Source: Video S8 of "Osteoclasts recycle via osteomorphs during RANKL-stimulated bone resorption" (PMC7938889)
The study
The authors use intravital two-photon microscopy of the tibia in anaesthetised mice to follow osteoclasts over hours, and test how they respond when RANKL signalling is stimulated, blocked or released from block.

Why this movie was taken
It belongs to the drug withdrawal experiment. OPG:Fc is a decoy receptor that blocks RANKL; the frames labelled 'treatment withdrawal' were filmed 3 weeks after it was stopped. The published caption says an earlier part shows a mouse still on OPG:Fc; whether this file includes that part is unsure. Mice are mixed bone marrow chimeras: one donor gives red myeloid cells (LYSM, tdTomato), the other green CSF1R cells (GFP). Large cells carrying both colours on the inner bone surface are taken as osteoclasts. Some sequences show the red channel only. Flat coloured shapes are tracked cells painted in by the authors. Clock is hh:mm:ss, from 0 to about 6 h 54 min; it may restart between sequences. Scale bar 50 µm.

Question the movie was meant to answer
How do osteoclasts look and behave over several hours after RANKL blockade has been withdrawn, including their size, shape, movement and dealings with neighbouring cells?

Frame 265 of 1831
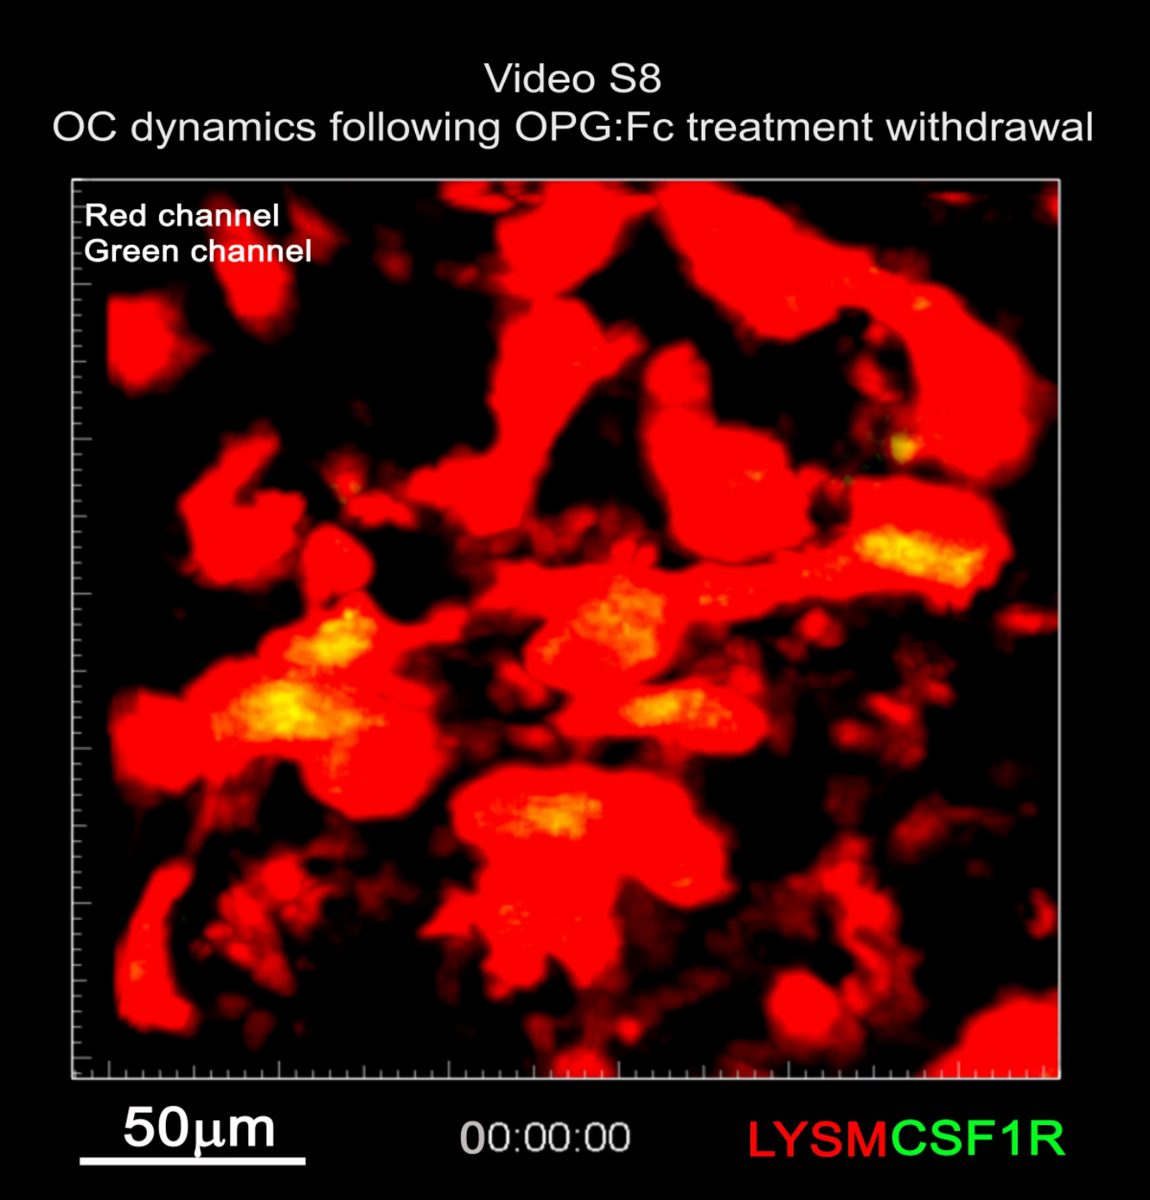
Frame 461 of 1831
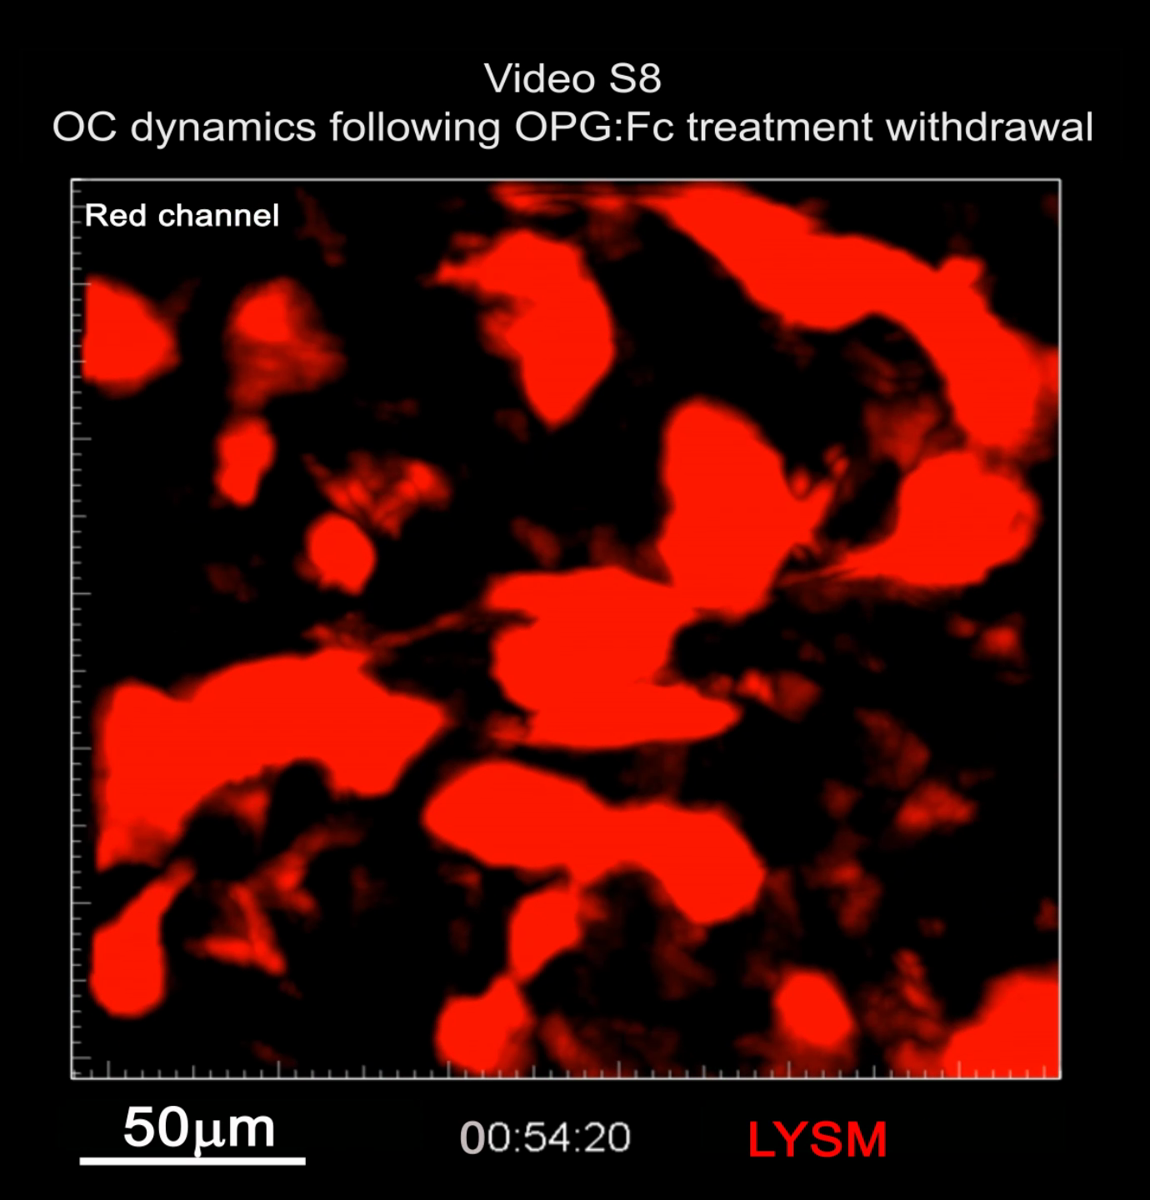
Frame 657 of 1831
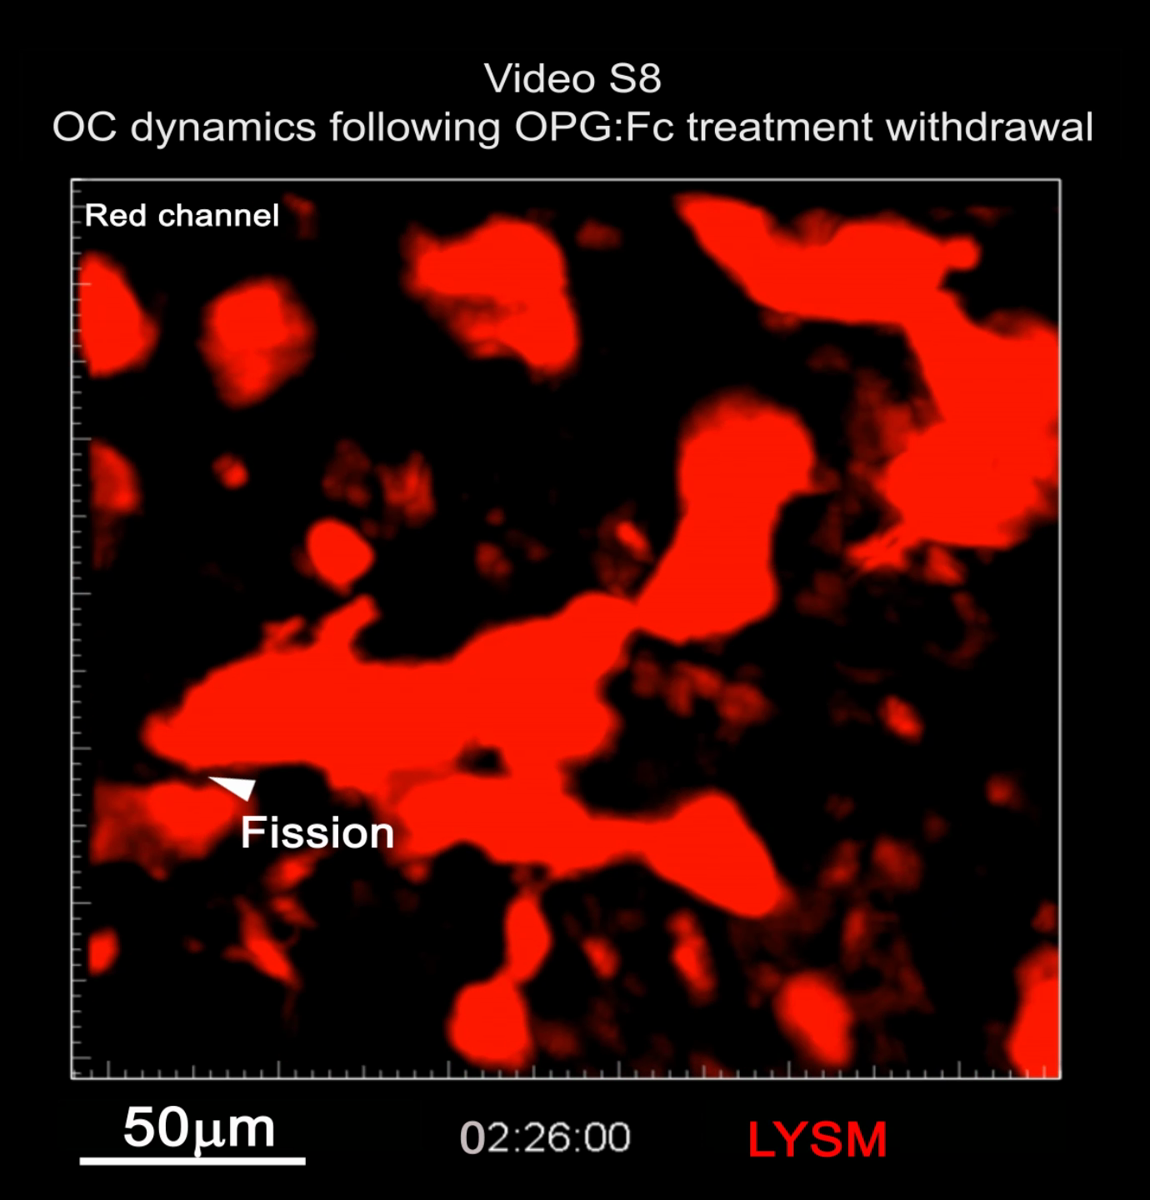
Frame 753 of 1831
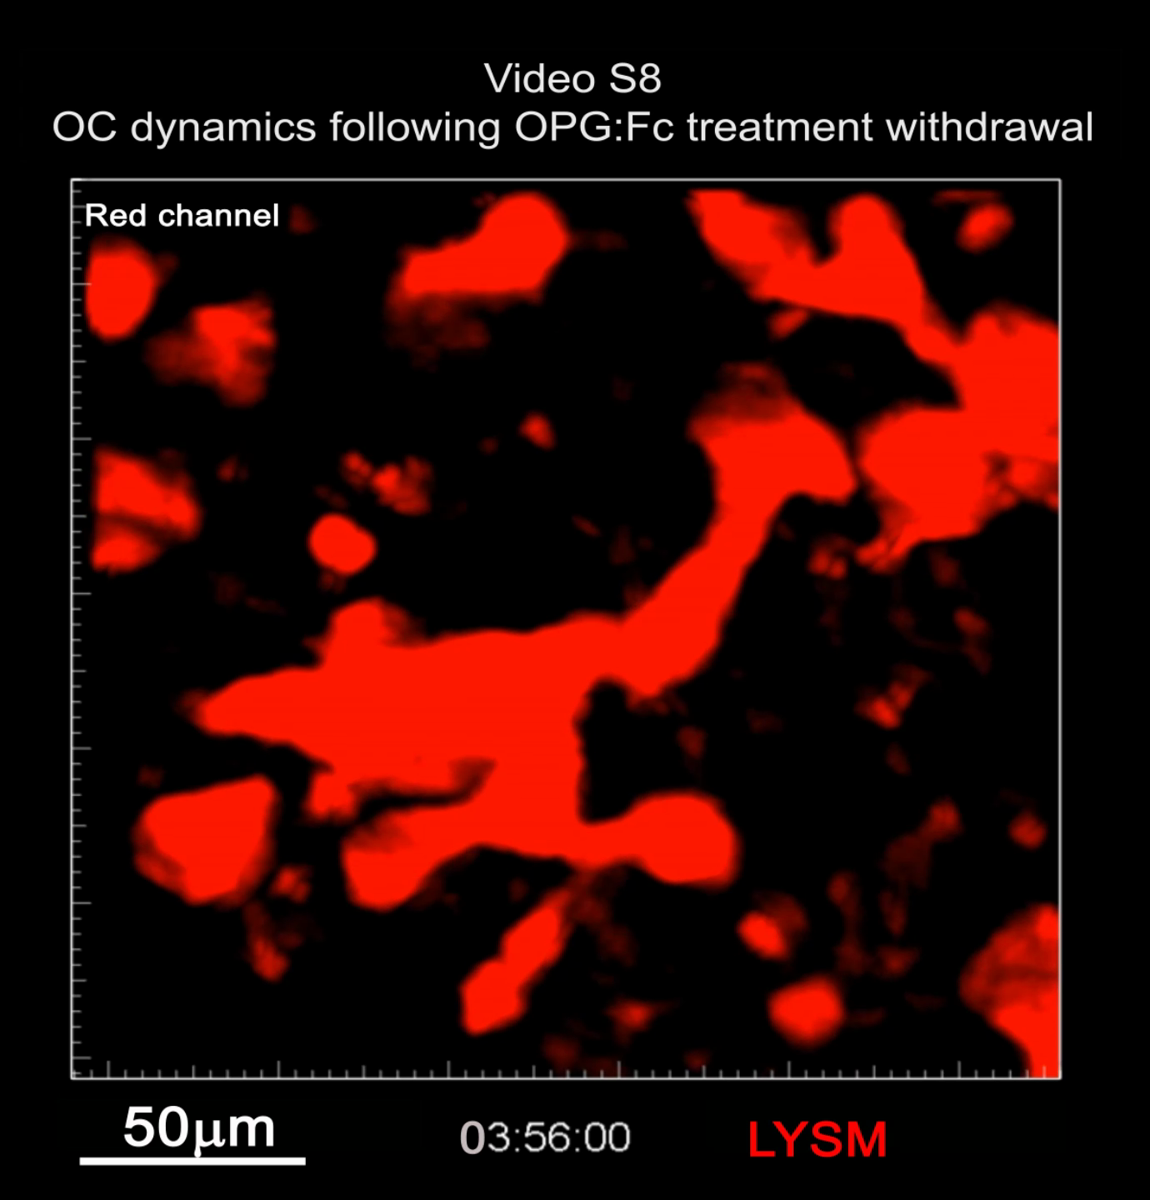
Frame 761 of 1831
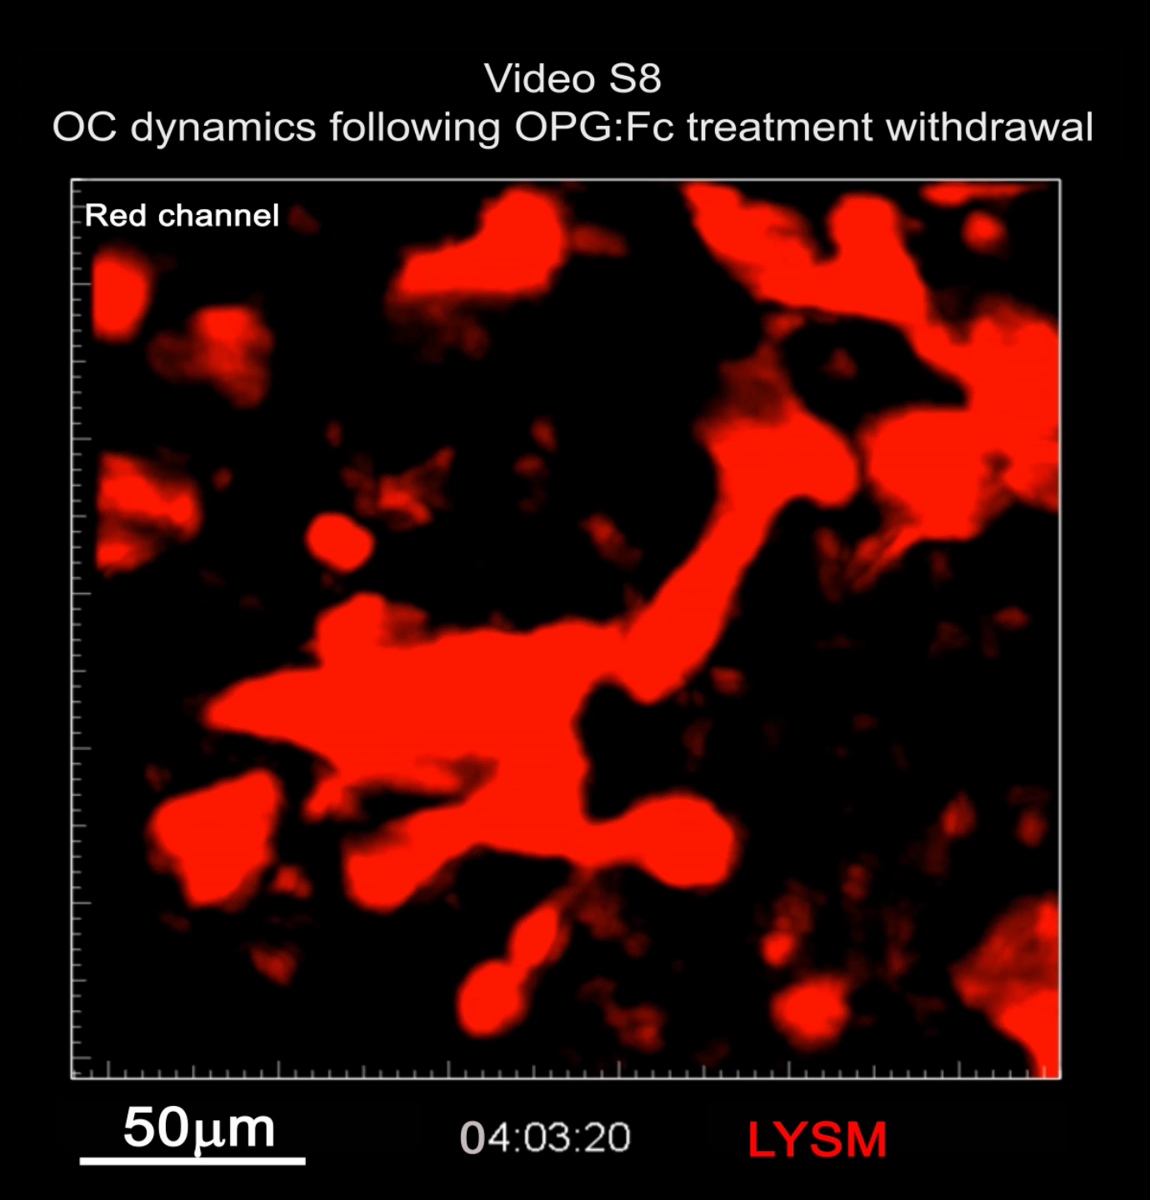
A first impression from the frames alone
A small cell that stays in place for about four hours becomes active, elongates and joins an unmarked osteoclast. Seen: a compact body roughly 10 to 15 µm wide touches or sits on a short neck at the top of the left-hand osteoclast at time zero, with only a fine seam at 0:02. It is clear of that cell by about 0:20. It then stays round and nearly fixed until about 4:16 on the replay clock, while the speckled cluster beside it keeps changing. From about 4:30 to 5:00 it becomes irregular. It is a curved rod near the left-edge osteoclast at 6:18, points into that cell at 6:39 and is continuous with its tip at the end. The notes mention the rod but not that it can be traced back to the resting round cell. Inference: it may be an unmarked fission product or a waiting precursor that later switches to migration and fusion. A long pause before re-fusion would be an unlabelled recycling event with its own time course. Final contact may still be overlap, and the change begins near a probable depth shift.

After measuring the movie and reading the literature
Resting round cell changes after touching a neighbour
In one movie, one small round red cell stays put for over four hours, its outline abruptly unites with a flickering neighbour, and an irregular body from that union ends against another red cell; fusion and osteoclast identity are not shown.

What was not tested comes first. Fusion, cell identity, depth and cell death need unsaturated 3D stacks, OsteoSense, nuclear and death labels, none of which are in this file. The case is one cell in one movie.

The movie is from a mouse three weeks after RANKL blockade ended, when osteoclasts repeatedly split and fuse. The first reader proposed that a small unmarked cell rests for four hours, wakes, and joins another osteoclast.

The rest is real. The body stays round, about 14 um wide, with positional spread 1.5 um per axis. One of two control cells in the field is equally static; the other moves 9 um. Its slow shrinkage is shared by the static control, so it says little about its health.

Its origin is unknown. At the start it touches the left osteoclast and a C-shaped cell, and which link is stronger varies between frames; both are lost within the first half hour. No fission is seen.

The change is abrupt. Within about three minutes its outline unites with a flickering neighbour: 157 and 110 um2 become 292 um2. Both playbacks show this, but they are one recording, with clocks 9 to 15 minutes apart. A speckled part later stands partly apart from an ovoid body. The later rod descends from this union; whether it is the round cell, the neighbour, or one inside the other cannot be decided. That contact caused the change is inference from timing.

The rod reaches the left-edge cell and the seam vanishes in the last frames. The red is clipped there and the seam had narrowed and reopened before, so contact or overlap fits as well as fusion.

The labels speak against osteoclast recycling. At the end green marks 66% of the large osteoclast and 71% of another green cell, but 0.1% of the left-edge cell; at the start the round body has none. Against this reading, green is patchy at the start, some painted cells then show little of it, and a green speck sits on the rod tip.

No repeat was seen in four other movies, but three were only surveyed. The small still cells in untreated S2 are much smaller and so a weak comparison.

The paper neither tracks nor describes this cell. Its Recycling 2 cell already waits hours before re-fusing, and in vitro work shows re-fusion too. What is left is one case whose rest ends when a neighbour touches it.

My commitment: an ordinary red myeloid cell contacted by a neighbour, about 60%; engulfment of a rounded dying cell, 20%; a depth or identity mix-up, 12%; a resting cell that wakes and fuses, 8%.

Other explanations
1) Dying rounded cell engulfed by the speckled neighbour; the rod is the phagocyte (about 20%). For: rounded, static, shrinking, then united with one neighbour with summed area; the paper describes rounded non-motile apoptotic fragments scanned and possibly engulfed by macrophages. Against: a static control also shrinks; 14 um exceeds the paper's <5 um fragments; the speckled part partly separates again; no spontaneous osteoclast apoptosis in >130 h by the authors. Brightness cannot be used because red is clipped. No death marker.
2) Different cell or depth change: the round body left view, or the rod is the speckled neighbour alone (about 12%). For: a depth step shortly before and the ambiguous merge. Against: body area is steady at 149-157 um2 up to the merge, which is caught in consecutive kept frames.
3) Fission product or precursor that rests and then fuses (about 8%). For: contact with the left osteoclast at the start, strongest link at frame 265, and final seamless outline. Against: equal or stronger contact with a second cell within minutes, no green in the body, end partner 0.1% green, shape change coincides with contact, clipped final join.

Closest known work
Nearest opened: PMC7938889, the same movie. Same: small cells beside osteoclasts, one marked cell (Recycling 2) waiting hours before re-fusing, LYSM+ macrophage contacts. Differs: its cells are followed from a visible fission. What is left as new: one unpainted round cell whose rest ends exactly when a neighbour touches it, cause untested.
PMC3349023 (opened, passages): in vitro fission; separated bodies can return and fuse, and small motile mononuclear cells act at fission sites. Differs: multinucleated parts in culture, no hours-long rounded rest.
PMC4048669 (opened only for words on mobility, none matched; otherwise abstract in listing): selective fusion of unlike partners in vitro.
PMC6221100, PMC7554939, PMC9718877: listing only, not opened.

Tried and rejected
Gradual self-started activation: rejected, the area trace is a step equal to about the sum of two touching objects. Left osteoclast as unique parent: rejected, continuity with the C-shaped cell is as strong. The bottleneck test does detect visible gaps (values 9-93). Two playbacks as two observations: rejected, same data with disagreeing clocks. Saturated continuity as proof of fusion: rejected. Shrinkage as a sign of death: weakened, a static control shrinks too. S2 cells as a size-matched control: rejected, they are several-fold smaller.

